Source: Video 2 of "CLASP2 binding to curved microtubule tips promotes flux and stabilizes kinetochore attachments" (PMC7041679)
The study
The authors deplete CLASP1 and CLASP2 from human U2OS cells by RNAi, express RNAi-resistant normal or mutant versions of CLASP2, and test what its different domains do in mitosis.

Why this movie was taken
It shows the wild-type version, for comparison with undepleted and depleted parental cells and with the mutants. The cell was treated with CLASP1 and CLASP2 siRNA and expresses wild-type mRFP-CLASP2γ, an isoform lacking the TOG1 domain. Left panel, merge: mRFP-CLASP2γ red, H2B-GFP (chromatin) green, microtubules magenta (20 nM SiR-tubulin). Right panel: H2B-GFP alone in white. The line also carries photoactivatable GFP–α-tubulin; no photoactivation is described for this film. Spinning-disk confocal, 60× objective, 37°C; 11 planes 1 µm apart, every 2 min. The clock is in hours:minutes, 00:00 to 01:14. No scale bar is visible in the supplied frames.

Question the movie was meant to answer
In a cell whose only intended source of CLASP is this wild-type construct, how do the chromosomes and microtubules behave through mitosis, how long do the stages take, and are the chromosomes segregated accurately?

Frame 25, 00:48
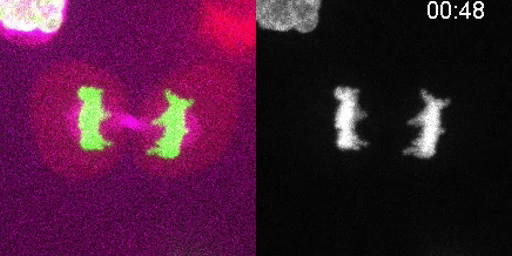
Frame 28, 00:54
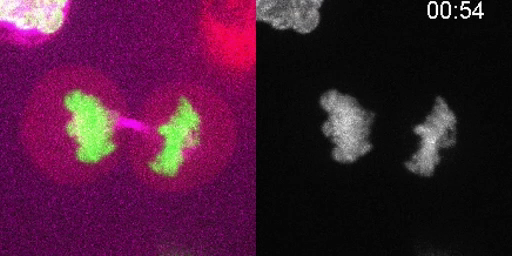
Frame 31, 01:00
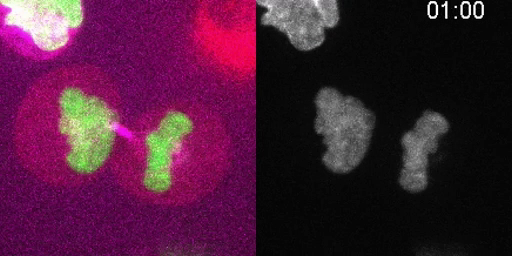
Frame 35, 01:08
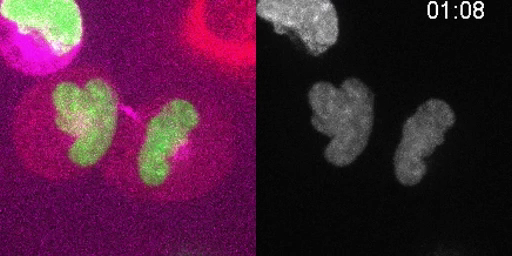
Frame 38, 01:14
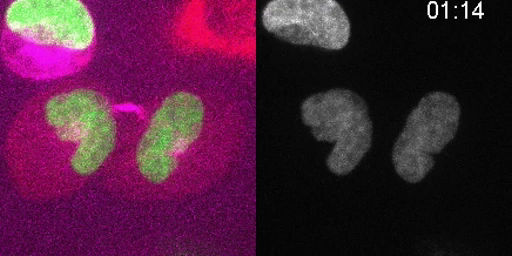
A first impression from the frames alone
A pointed, dim chromatin corner in one daughter aims at the midbody bundle and faces a knob on the sister nucleus. Seen: from about 00:54 to 01:06 the broader nucleus keeps an angular, fainter H2B-GFP corner on its sister-facing side while the rest of its outline rounds. In the merge the midzone bundle appears to start at or beside this corner (clearest at 00:58-01:02). The narrower nucleus keeps a small knob, derived from a trailing arm, near the other end of the bundle until about 01:02. Both features smooth away by about 01:10. The notes call the outlines smooth and see no bridge, and do not mention the corner. Known: ultrafine DNA bridges can lack histone signal, and midzone microtubules can abut re-forming nuclei. Inference: the two chromatin masses may be tethered for more than 20 minutes after anaphase onset, either by a sub-resolution DNA link or by midzone microtubules attached to the re-forming envelope. A chance late-trailing arm is the simple alternative. This bears directly on whether segregation was fully clean.

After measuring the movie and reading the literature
Dim nuclear corner beside the midbody bundle
After one cell divided, one daughter nucleus kept a faint corner on its sister-facing side for about 12 minutes; the microtubule bundle lay beside it and no DNA thread was seen, so a leftover trailing chromosome arm is more likely than a tether, though the cause was not tested.

The decisive test, whether corner, bundle and knob share a depth, cannot be run: no single planes are supplied. Nor was any bridge or envelope marker imaged. Everything below concerns one cell.

When a human cell divides, chromosome arms trail toward the midzone and are drawn in as the daughter nuclei re-form. The question was whether a faint corner on one daughter, facing a knob on its sister across the microtubule bundle, means the two stayed tethered.

The corner is real. In 7 of 7 frames from 00:54 to 01:06 the dimmest part of the left nucleus's rim lies at the corner, at 0.61-0.77 of the median. It is sharply pointed only until about 00:56-00:58. The sister's knob is visible, but by measurement is no sharper than much of that nucleus's outline, and its rim is bright.

The bundle lies beside the corner rather than starting at it. A trailing projection was within 3 pixels of the bundle axis in 3 of 3 frames at 00:48-00:52; the corner was then 6-13 pixels off it in 7 of 7 frames. Evidence against a clean separation: at 00:54 the rim where the bundle points is nearly as dim as the corner, and it stays in the dimmer third or so of the rim throughout. The bundle remains next to this nucleus in 11 of 11 frames, including after the corner has rounded, so contact alone does not make a corner.

No chromatin thread was seen in 7 of 7 frames. The scan found the visible bridge of Video 10 easily, but implants show that a thread of a few counts could escape. Four frames outside the window gave peaks of z 4.3-5.8 that were not resolved. An ultrafine DNA bridge is not excluded. Tubulin leaking into the green channel is too weak, about one count against about thirty.

Of three other telophase cells, two show points beside the bundle and elsewhere on the rim; the one undepleted cell does not. These are judgements by eye, and too few to link corners to any treatment.

I favour a trailing arm being absorbed, seen as a thin flange of a spreading nucleus (about 70%). The spike and the corner are seen; their continuity was followed by hand and the thinness is inferred. A local microtubule effect remains possible (about 20%).

The paper does not mention the corner; Figs. 4 and 5 count lagging chromosomes and bridges only. The nearest paper, PMC5569077, already treats trailing arms and delayed envelope assembly. What is left is a single description, of low interest.

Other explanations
1) Midzone microtubules abutting the nucleus held back local decompaction or envelope closure: about 20%. For: early alignment 3 of 3 frames; bundle within 3.6 px of the left rim in 11 of 11 frames; rim near the bundle tends to be dim; frame 28 tie. Against: dimmest sector is the corner, not the bundle landing, in 29-34; contact outlasts the corner; V1 mock has contact without a corner (1 cell, by eye).
2) Histone-poor ultrafine DNA bridge from corner to knob: about 6%. For: H2B-GFP cannot exclude it; the features face one another. Against: no thread in 7 of 7 frames (limited sensitivity); bundle and corner diverge; the knob is not distinctive by measurement. Steady separation neither proves nor excludes a tether.
3) Tubulin signal in the green channel: about 3%. V1 mock's bundle does show a weak excess in the H2B panel (28-31 versus 23-25 counts), but in Video 2 it is 0.6-1.6 counts in frames 28-34, against a corner excess near 30.
4) Misregistration or compression: about 1%.

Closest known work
Nearest: PMC5569077 (opened at passages). Same: chromatid arms normally trail toward the midzone while nuclei re-form, and long trailing arms delay envelope reassembly. Differs: Drosophila neuroblasts, long arms. Left as new: only a description of one dim corner in one human telophase nucleus, no mechanism.
PMC3501164 (opened at passages): core envelope regions on the surfaces proximal and distal to the spindle. Differs: membrane proteins, not chromatin shape.
PMC13468122 (opened at passages): ultrafine bridges persisting into telophase and interphase, coated by RPA2 then CHMP1B/IST1. Differs: induced by ICRF-193, stained directly.
PMC7072206 (opened at passages): over-stable telophase microtubules give doughnut nuclei under TPX2 excess. Differs: gross defect.
PMC8324300 (opened at passages): ESCRT-III seals the envelope and clears spindle microtubules, but microtubules are dispensable for CHMP7 assembly.
PMC6706241 (abstract only): midzone Aurora B and Cdk1 control mitotic exit.

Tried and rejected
The automatic tip tracker jumped between corner and lower rim, so corner positions were placed by hand. A disc-average rim measure was biased by corner geometry and replaced by a fixed-depth ring. Integrated nuclear signals differed between sisters in telophase (about 290k versus 180k), but were near equal in anaphase and converged to about 253k versus 218k by frame 38; this was read as orientation, not unequal DNA, which is inference. The first montages cut off the corner and were redone. Tubulin bleed-through was tested and is too weak. No conversion to micrometres. The other films were not run through the sector measurement.

